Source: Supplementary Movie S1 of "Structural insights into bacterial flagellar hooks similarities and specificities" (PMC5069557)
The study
The authors compare FlgE, the protein that builds the flagellar hook (the flexible joint between motor and filament), from different bacteria using crystal structures. They also build Salmonella strains whose FlgE carries extra domains from Campylobacter jejuni, and examine their flagella and motility.

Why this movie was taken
To look at cells of a chimeric strain in liquid medium next to wild type. Left panel: Salmonella enterica SJW1103, wild type for motility and chemotaxis. Right panel: strain TMT233a, whose flgE gene encodes S. enterica FlgE with domains D3 and D4 of C. jejuni FlgE inserted. On-screen labels name the strains in part of the movie. There is no fluorescent marker; cells appear mostly dark on a light background. The optics, medium, frame interval and scale of this movie are not stated (the paper's separate speed measurements used dark-field optics at about 23 °C). About half of the file's frames are repeats.

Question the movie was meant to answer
How do cells with the chimeric hook protein behave in liquid, compared with wild-type cells?

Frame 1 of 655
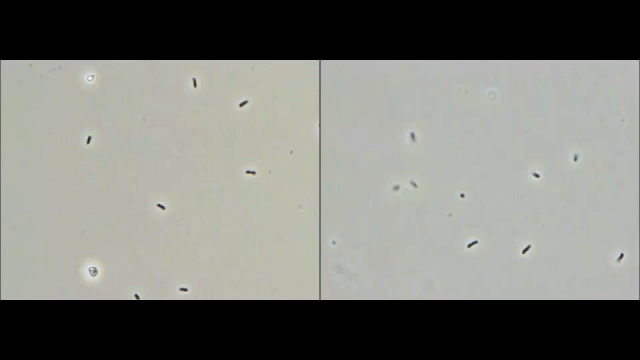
Salmonella swims by rotating several flagella spread over its body, and each one is a rotary motor in the envelope, a short curved hook and a long helical filament. The hook, a tube of roughly 120-130 FlgE subunits in wild type, acts as a universal joint: it bends easily while passing on torque, so filaments from all sides can gather into one bundle behind the cell. In Salmonella generally, counterclockwise rotation bundles the filaments and drives runs, while a switch to clockwise disrupts the bundle and the cell tumbles.

The chimera carries C. jejuni domains D3 and D4 on its FlgE. They probably add bulk to the hook's outer surface, where they could stiffen it or hinder subunits sliding past each other as it bends. The movie asks whether such cells still swim, and how well.

At the start, both strains are sparse, mostly separate short rods of broadly similar shape, so the chimera shows no obvious growth or division defect. Several chimeric cells look pale and blurred beside sharp neighbours, suggesting that they lie at different depths in the liquid. Flagella and hooks are not resolved here, so function must be read from body movement, and one still cannot tell swimming from drifting or stuck cells.

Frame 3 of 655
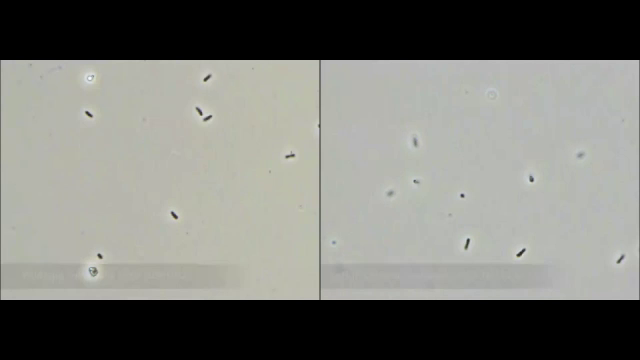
The chimeric cells are moving and turning, so at least some of their motors are probably working. Each one can be matched to a cell within about a body length of its earlier position, most having shifted about a third of a length or more. They do not all go the same way, and the dark dot beside them stays put, so flow alone is an unlikely cause.

Three of these cells swing by roughly 45-50° as they shift. One is a sharp long rod; another is a short rod that pales and turns, as if tilting through the focal plane. Such swings could come from a loose or off-axis filament bundle, a tumble, or Brownian rotation of a short body, and two time points cannot separate these.

Wild-type travel cannot be read across this gap. The wild-type rods lie roughly one to four body lengths from any likely match, although their debris has not moved. That panel has probably skipped some time here, so the jump is not evidence that normal hooks drive faster swimming.

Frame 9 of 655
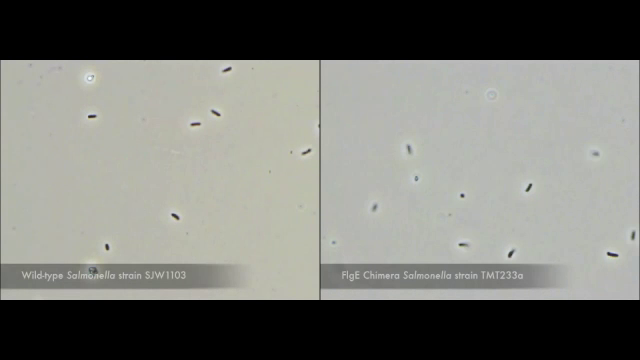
Wild-type cells run while chimeric cells travel and keep reorienting. Two neighbouring wild-type rods pass in opposite directions along their own long axes, and two others advance about one and a half to two body lengths with their axes close to the path. This is what thrust from a bundle behind the body should produce. Two more wild-type cells barely advance; one swings widely, which could be a tumble or a tether.

Chimeric rods swing through large angles and tip toward end-on between successive images, mostly shifting about one body length. However, two pale cells move steadily by roughly two lengths, and another enters from the side. Over these images the better movers of the two strains step at a similar pace, about half a body length each time.

The chimeric motors probably generate some thrust, but their bundles may be unstable. Slow flow or diffusion could contribute; the unmoving dark dot may be a stuck cell or debris.

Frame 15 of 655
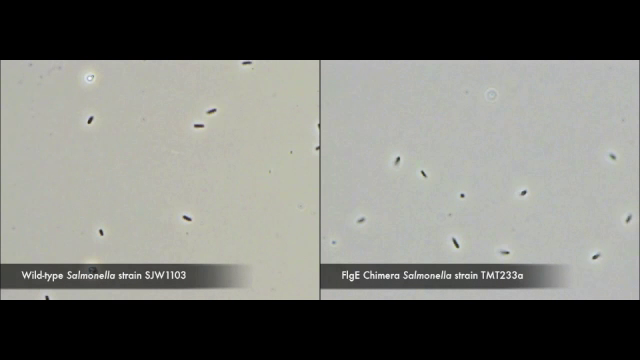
Several chimeric cells are swimming, but their bodies wobble strongly as they go. Five move about one and a quarter to two body lengths, in steady steps and in several directions, so a common flow cannot explain them. Meanwhile their axes swing back and forth and often point away from the path. The others shift about a body length or less while turning, and one end-on cell tips over to show its full rod. The hooks probably still pass on torque, with filaments forming loose or off-axis bundles that push the body sideways.

Wild-type cells go no farther here, but their runs are straighter. Two advance with their bodies close to the path, while another swings sharply almost in place, returns near its old heading and moves off, as in a brief tumble. Three others barely advance.

Over this interval the strains differ more in body stability than in distance. Images this sparse may miss the wobble's true rate.

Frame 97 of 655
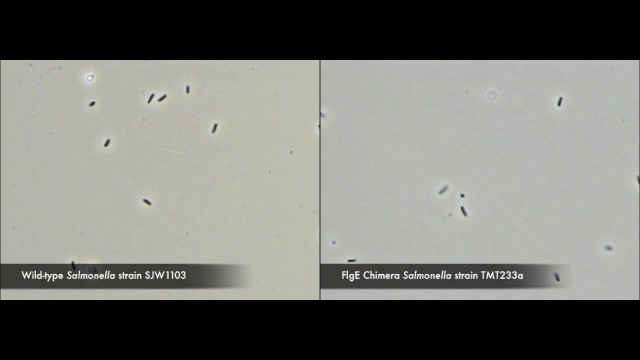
Both strains are swimming: over this longer interval nearly every mobile cell covers many body lengths of path while the debris stays put. Some end close to where they began, because their paths fold back; one wild-type rod swims out and returns to within about two lengths of its start. Sustained paths in several directions make drift or diffusion a poor explanation for the chimera.

Another wild-type rod runs several body lengths with its axis on its path, then turns back and runs on. This fits a bundle driving a run, then a brief reorientation, probably a tumble, and a new bundle.

A chimeric rod traces a broad arc toward the edge of the field, its body turning with the path. Some mutant hooks therefore probably pass on enough torque, and bend enough, for sustained swimming. Yet many chimeric cells still tilt end-on or fade out of focus, while the wild-type rods stay sharp. The insertion may leave the bundle less steady, but differences in sample depth could also produce this contrast. The dark dot still has not moved, so it is debris or a stuck cell.

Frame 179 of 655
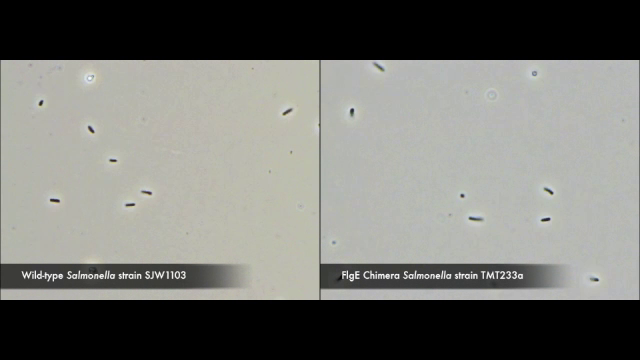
A chimeric rod makes the longest run of this interval, so a hook with the C. jejuni domains can probably still bend and pass on torque well enough to hold a working bundle. From beside the dark dot it swims about fifteen body lengths on a gently bending path to the far corner, farther than any wild-type run here (about nine lengths). Its axis swings widely and it fades and sharpens on the way, so wobble and changing depth do not stop it. A longer chimeric rod enters from the opposite side and covers about ten of its own lengths, mostly along its axis. My early suspicion that the mutant bundles may be unstable is therefore too general.

The chimera is less uniform, though. One cell turns end-on, shows its full length, turns end-on again and lies flat, all while advancing. This could reflect an off-axis or intermittent bundle.

Wild-type cells also alternate. One runs straight along its axis; another swims several lengths, then stays nearly in place while its axis swings by roughly a right angle. That fits a tumble or stalled bundle, but motor direction is not visible. Wild-type bodies stay flat and sharp, perhaps partly because of sample depth.

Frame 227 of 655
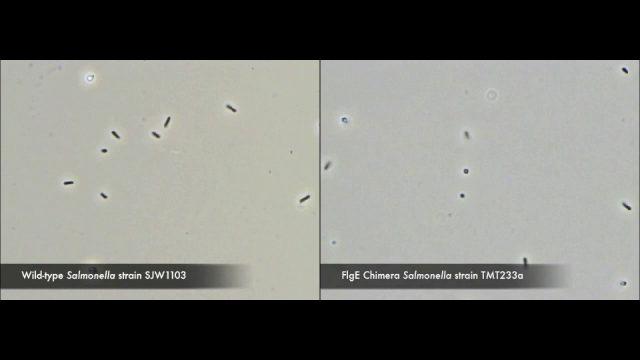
Chimeric hooks can probably support not only a run but a run, a reorientation and another run. One chimeric rod swims toward the side along its own axis, covering about half a body length per distinct image, as fast as the quickest wild type here. It slows, tilts toward end-on, then heads off at a steep angle. That resembles a tumble, although unaided bundle failure could look the same.

Other chimeric cells keep their unsteady posture. One passes the unmoving dot at a steady pace with its body at times across its path, then turns end-on. Another hardly travels while alternating between flat and end-on, perhaps tethered by a pole or swimming vertically.

Wild type also varies. Two neighbouring rods run the same way, aligned with their paths, and another probably reverses within one step. However, one wild-type cell swims in and then only swings in place, so stalling is not unique to the mutant. The clearer difference remains the chimera's frequent out-of-plane tilting, which sample depth could still explain.

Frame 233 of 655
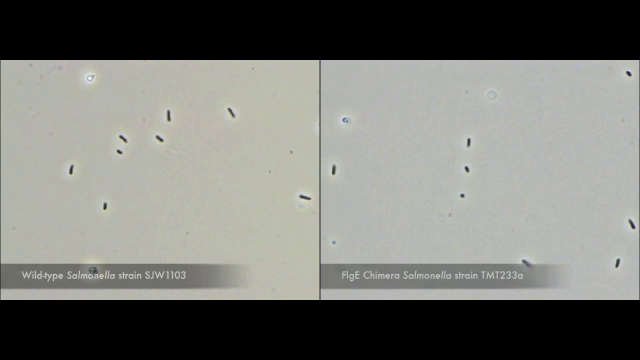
Large body swings also occur with normal hooks: the wild-type cells now wobble and turn about as strongly as the chimera. One wild-type rod advances little more than a body length while its axis points alternately along and across its path. Two others swing widely in place, as if tumbling or held at the surface, and one short cell makes steady progress of about two of its own lengths. My frame 15 claim that the strains differ mainly in body stability was therefore too strong for short stretches like this.

Meanwhile, two chimeric cells swim well. One travels about one and a half body lengths in even steps with its axis close to its path. The other tips from nearly end-on to full length while moving about two lengths, so its hooks probably still pass on useful thrust. Two pale chimeric cells also sharpen as they turn, showing movement through the focal plane, while one stays nearly end-on and barely shifts. In other studies of bacteria with many flagella, the bundle pushes the swimming body off its axis and makes it wobble even with normal hooks (PMC6126814); that could explain the wobble in both strains.

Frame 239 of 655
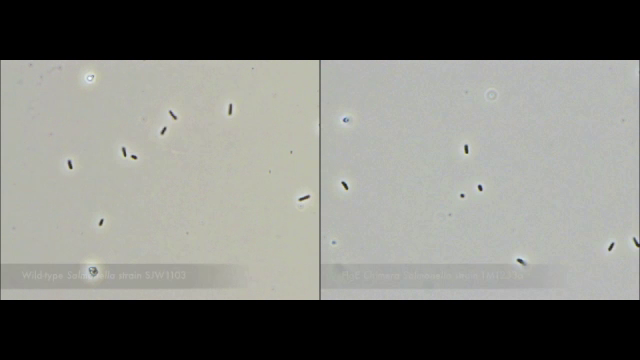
Over this interval the chimeric cells out-travel the wild type, so the inserted domains do not stop hooks from passing on thrust. Four chimeric rods move in fairly even steps, three by about one and a half body lengths and a short one by nearly three of its own. One goes opposite to the others, so flow alone cannot explain it. Two of the four swing their axes across the path as they go, probably because the bundle pushes off-axis. Another chimeric rod swings out and back while shifting less than a body length. One with a blurred end barely shifts, perhaps because it is held at that pole.

Only three wild-type cells make clear progress, up to about two lengths, including two that nearly touch and then separate. The others swing through tens of degrees with little travel, one beside a pale round object. They may be surface-held, tumbling or poorly bundled.

Most chimeric rods stay dark here, which weakens my frame 227 claim that out-of-plane tilting is the clearer strain difference.

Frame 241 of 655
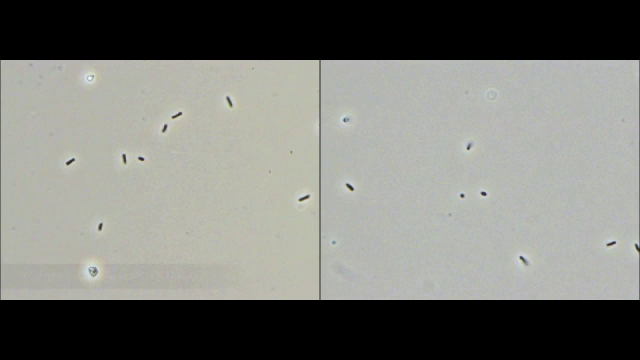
Both strains reorient more than they travel over what is probably a single image step, since frames 240 and 241 look alike. No matched cell moves as much as a full long-rod length, so the travel advantage I gave the chimera at frame 239 does not persist.

Two wild-type rods swing through roughly 70-80° while barely moving. That could be a tumble, but an off-axis bundle or attachment by one pole would look similar. Others still make progress: the near-touching pair separates further, the long cell moving close to its own axis, and the upper rod slides more than half a body length close to its axis, which swings by about 30° as it goes.

Most chimeric rods also turn. One near the dark dot shifts nearly its own short length while staying foreshortened; another shortens and pales at one end, tipping through focus; a third swings about 40° almost in place. Swings this large within one step mean that the wobble's true rate is not resolved in either strain.

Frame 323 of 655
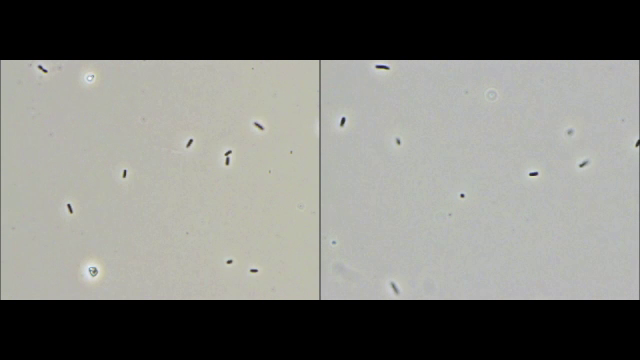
Cells that seemed stalled can start running again, so poor travel need not mean a failed hook. Two wild-type rods at opposite sides of the field first barely move while their axes swing through large angles, then each swims off for many body lengths. That weakens the attachment explanation I offered for such cells, unless they were held only briefly; a tumble or loosened bundle that later re-formed is equally possible. Another wild-type rod swims toward the pale debris and then heads back.

The chimera shows the same range. Two rods make nearly straight runs, the longer covering about twelve body lengths at roughly half a length per distinct image, matching the fastest wild type, so their hooks probably flex enough to keep a bundle together. A third lingers, then darts away. One chimeric rod stays within about a body length throughout, alternating between end-on and flat, perhaps held at one pole. Chimeric cells still pale and sharpen more often, which again suggests movement in depth but not necessarily a hook defect.

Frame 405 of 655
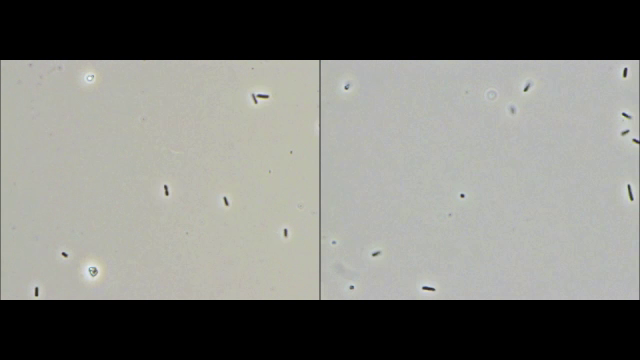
Each strain has cells that run and a cell that seems held, so being held is not a mutant trait. One wild-type rod drifts upward, then stays within a fraction of its length at one spot while its axis swings through large angles and finally settles. A chimeric rod at the field's edge likewise stays put while its axis changes. Both are probably attached or trapped at the surface with some motors still turning, so my frame 323 doubt about attachment was too general.

Meanwhile, a short wild-type cell runs past the lower debris, mostly straight, then turns. The close wild-type pair heads off the same way, but one far outpaces the other, so swimming speed varies even with normal hooks.

A pale, foreshortened chimeric cell keeps an almost straight course for about eleven body lengths, then turns sharply near the lower edge and swims on, so its hooks probably sustain a run outside the focal plane. Another chimeric cell creeps a few lengths, alternating between end-on and flat, perhaps with an unsteady bundle.

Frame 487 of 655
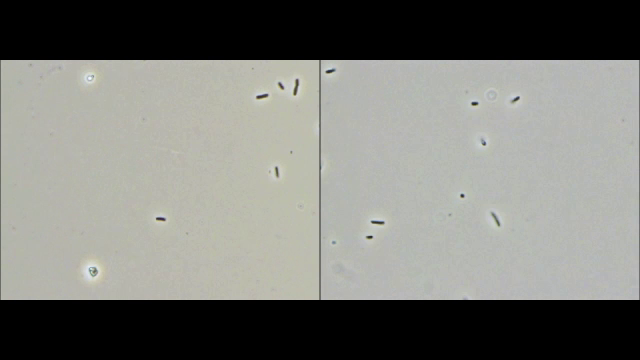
Cells that swim and cells that are held now separate clearly within the wild type, so stalling cannot be read as a hook defect. One rod of the close pair stays at one spot throughout, its axis rocking, while its partner probably moves off. A longer rod swims in nearby, then stops and only rocks. Both are probably held at the surface, which strengthens the attachment reading. A wild-type rod narrowed at mid-length, probably dividing, still swims past the lower debris and out of view, so its flagella evidently keep working.

The chimera sustains travel too. Its longest rod crosses inward for roughly seven or eight body lengths, slowing near the dark dot, while its axis swings repeatedly across its path. Off-axis bundle thrust could cause this precession without stopping progress. Another follows an arc from the lower edge, then slows and turns crosswise. Several chimeric cells still tilt end-on or pale, and those at the far edge disappear from view, so depth and departure still limit any comparison.

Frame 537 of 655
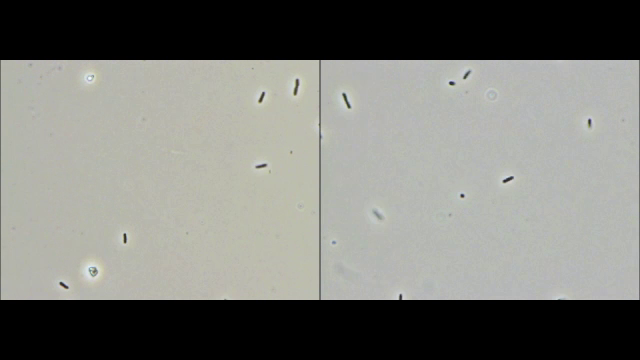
Attachment now shows different degrees in both strains. In the wild type, a long, kinked rod keeps both position and axis, so it is probably bound along its side. Its neighbour pivots about one spot, as a cell held at one point would. A smaller rod beside them swims out of view; if it was one I called held, the hold was temporary. Free wild-type cells also turn often: one near the debris swims sideways, turns downward, then backs up.

A long chimeric rod stays within about half a length but fades and sharpens repeatedly, so it is probably tethered loosely and bobbing in depth.

Other chimeric cells swim freely. A long rod runs straight along its axis for about five body lengths at a steady pace, roughly a third of a length per distinct image, until it leaves; another enters from the opposite edge, also aligned with its path. Their hooks are probably flexible enough for a stable bundle. A third advances, stalls and blurs, then sharpens and edges onward.

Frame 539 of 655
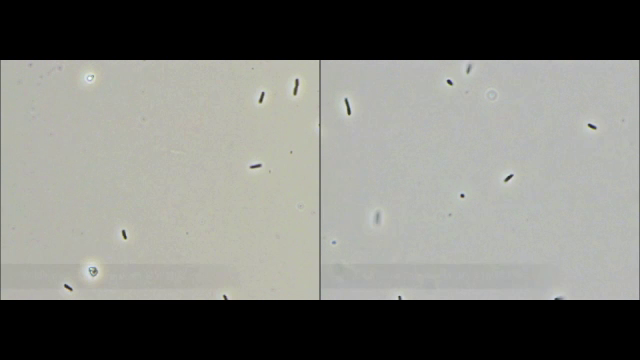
Over what is probably one image step, chimeric cells reorient more than wild-type cells, while the movers in both strains advance only about half a body length. A pale chimeric rod turns roughly 45° almost in place while staying out of focus, so it is turning at another depth. Near the far side, a foreshortened chimeric cell swings across and shows more of its length, and a nearly end-on cell near the top tips into a short rod. Loose bundles or tumbles could do this, and so could a tether.

Two wild-type rods, one at mid-field and one beside the lower debris, slide along their own axes, as bundle thrust predicts. The long chimeric rod near the inner edge does the same, so its hooks probably still pass on useful torque. The kinked wild-type rod again keeps position and axis, supporting side-on attachment. One step is too short to make the difference in turning a strain trait.

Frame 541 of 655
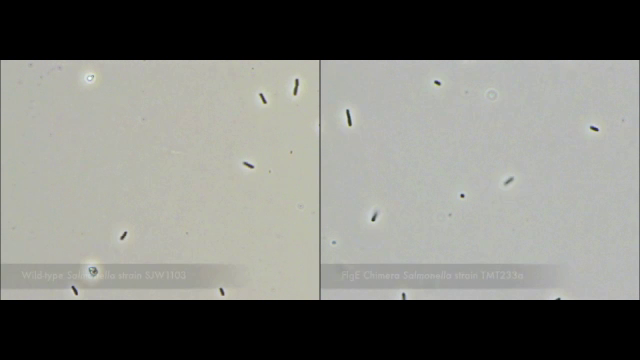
Turning passes to the wild type in this step, so the stronger chimeric reorientation at frame 539 was not a lasting difference. The rod near the lower debris swings roughly 50° almost in place, and the one beside the kinked cell swings about as far about one spot. The second still fits attachment at one point. The first slid along its axis a step ago, so a tumble or loosened bundle is more likely than a firm tether. Two other wild-type rods turn while advancing about half a body length or slightly more. The kinked cell again stays fixed.

Meanwhile the chimera shows useful thrust: its longest rod slides a little over half a length along its axis, and a foreshortened rod near the top moves more than its visible length, at an angle to its axis. Their hooks probably still pass on torque. Both go about twice as far as in the neighbouring steps, so the chimeric panel may have skipped an image here and distances should not be compared between strains. Two others change depth with little travel: one pale rod darkens at its lower end, while a sharp one fades. The rod at the upper edge is no longer visible, having left or gone out of focus.

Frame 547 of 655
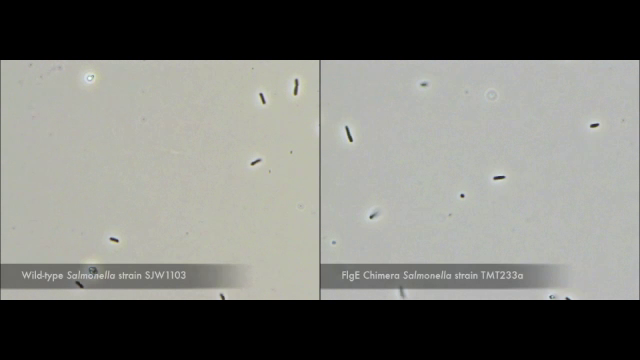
Both strains swim and turn again, and the longest chimeric rod gives the clearest run. It advances almost one body length in even steps close to its axis, rocking only slightly, so its hooks are probably passing on torque to a steady bundle. The pale chimeric rod near the dark dot sharpens, levels out and moves most of a length, so its fading a step ago was a change of depth or tilt rather than a lasting stop. The rod near the top travels steadily too, but tips end-on and fades, perhaps because off-axis thrust carries it out of focus.

Other chimeric cells stay put. One swings widely almost in place, and the blurred one pivots around its sharp lower end, as if held by that pole.

In the wild type, the rod above the lower debris turns progressively through roughly 75° while moving about a length. This gradual turn weakens my frame 541 preference for a tumble and could be a curved or wobbling swim. The cell beside the kinked one now barely rocks, so its pivoting is intermittent.

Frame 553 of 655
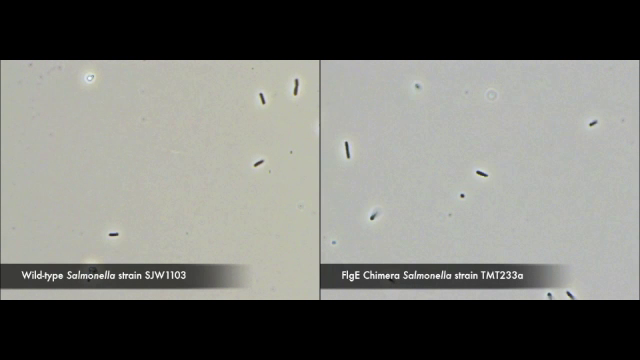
The chimera gives the better-directed swimming in this interval, so its hooks are probably still passing torque to working bundles. Its longest rod advances about three-quarters of a body length in fairly even steps, rocking only slightly around its path. The rod near the dark dot, now sharp, covers roughly one and a third lengths, close to its axis, although that axis tilts by tens of degrees. Such wobble fits slightly off-axis thrust that does not stop progress.

Other chimeric cells travel little. One swings steeply and partly back almost in place, the blurred one still pivots around its lower pole, and the top cell stays nearly end-on and pale.

In the wild type, the rod above the debris swings out and back through roughly 45° while shifting only about half a length. This reversal favours wobble over the curved swim I also allowed at frame 547. The kinked cell and its neighbour stay fixed, so both are probably held. Cells passing under the labels cannot be followed.

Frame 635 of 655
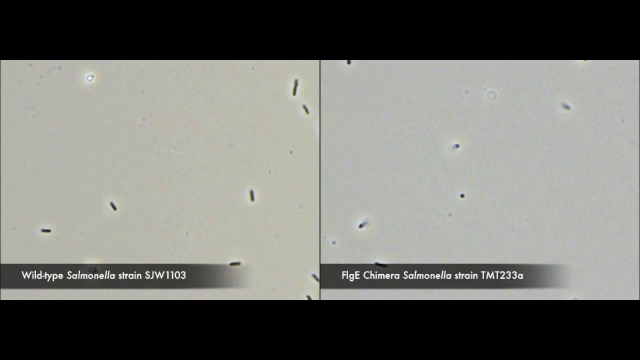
A wild-type cell resumes swimming after being held: the neighbour of the kinked rod first only rocks, then leaves along its own axis, its steps lengthening until it is about seven body lengths away. Its motors and hooks were therefore usable during the stall, and it probably came free of the surface or re-formed its bundle. The kinked rod stays fixed. Another wild-type rod swims in, then stops and only swings.

In the chimera, the longest rod runs steadily along its axis for about five body lengths, roughly a quarter of a length per distinct image, until it reaches the label, where it becomes hard to follow. It is strong evidence that these hooks can support a stable bundle. The top cell travels about six lengths while repeatedly tipping end-on, so out-of-plane posture need not stop progress. The rod near the dark dot advances, then lingers and tilts.

The blurred chimeric cell shifts by about a length and fades and sharpens, which weakens my frame 553 reading of a fixed polar pivot; it may be loosely tethered or pushing vertically.

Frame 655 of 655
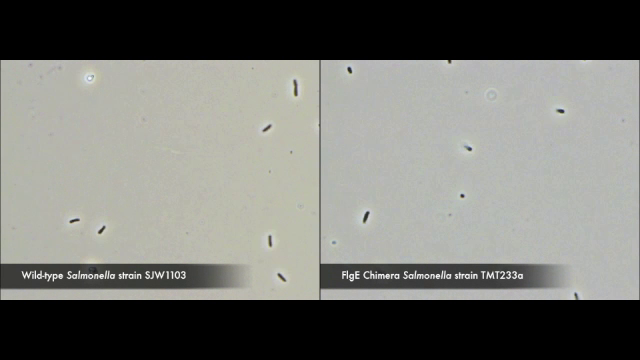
Wild-type cells travel more in this last interval. Two rods on the inner side advance steadily by roughly three to three and a half body lengths, rocking only modestly about their paths, as bundle thrust predicts. The rod beside the kinked cell swings sharply, then runs off for about three and a half lengths. Of two cells now converging, one had been swinging in place at frame 635 and now progresses while rocking, and the other turns before moving off; a tumble and new bundle could explain these changes. The kinked rod rocks slightly in place, so its attachment is probably looser than side-on binding.

Chimeric cells mainly reorient. One moves out and partly back by about a length and a half, sharpening as it goes; the blurred cell levels into a sharp rod within a length, supporting a loose tether or vertical swimming.

Given the earlier long chimeric runs, this difference is probably sampling: the modified hooks support swimming, while any loss of bundle stability remains unproven.

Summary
Salmonella swims when rotary motors turn helical filaments through flexible hooks, which let filaments from all over the body gather into one pushing bundle. Flagella are not resolved here, so bundle and hook function is inferred from body motion.

By frames 9-15 both strains were moving in several directions past stationary debris, so flow alone cannot explain it. Cells of both strains typically moved about a third of a body length per distinct image, and the fastest tenth of steps covered half to two-thirds of a length. Chimeric cells ran about fifteen body lengths by frame 179 and twelve by frame 323, crossed seven by frame 487, and ran steadily along their axis by frame 635. Wild-type cells ran as far, turned, stopped and restarted, as at frames 323 and 635. Some cells in both strains stayed at one spot, probably held at the surface. The lead changed: chimeric cells travelled farther around frame 239, wild-type cells at frame 655. Wild-type rods at times wobbled as much as the chimera (frame 233), but over the whole movie chimeric rods turned somewhat more between images (typically about 20° against 15°). The apparent wild-type jump at frame 3 is probably a break in that panel, not fast swimming.

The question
The movie answers partly. It shows that chimeric cells swim in liquid at a pace similar to wild type's, with runs that at times match or exceed it (frames 179, 227 and 323). The modified hooks therefore probably transmit torque and bend enough to support a bundle. Chimeric cells wobble somewhat more, tip end-on and leave focus far more often: about a quarter of chimeric sightings are pale against almost no wild-type ones, throughout the movie. Because wild-type cells hardly ever leave focus, they were probably filmed in a shallower layer or nearer a surface, so this contrast cannot be assigned to the hook. With one small field per strain, an unstated frame interval and scale, and occasional skipped images, the movie cannot give absolute speeds, exclude a small speed difference, or show whether tumbling or bundle stability differs. Chemotaxis is not tested.

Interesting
First, chimeric cells often tip end-on or fade, even while travelling (frames 179 and 635). In C. jejuni, D3 and D4 form the outermost layers of a wider hook and add contacts between subunits (PMC5097172), and in Salmonella a hook of abnormal length increases body wobble (PMC6126814), so a bulkier, stiffer hook might push the bundle off-axis. A deeper chamber could give the same view. Confidence in a hook effect is low. Three-dimensional tracking of both strains in matched chambers, with labelled filaments, would separate these.

Second, wild-type cells stall while swinging, then swim away (frames 323 and 635). Brief surface attachment or bundle loss and re-formation could explain this. I am fairly confident of the restarts but not of the cause. Filament imaging, non-stick glass and a smooth-swimming cheY mutant would help.

Third, a wild-type rod narrowed at mid-length, probably dividing, still swims (frame 487). Thrust may persist through constriction, with flagella on both halves joining one bundle. I am moderately confident of its motion, less so of division. Membrane and filament labelling, with tracking until separation, would test it.

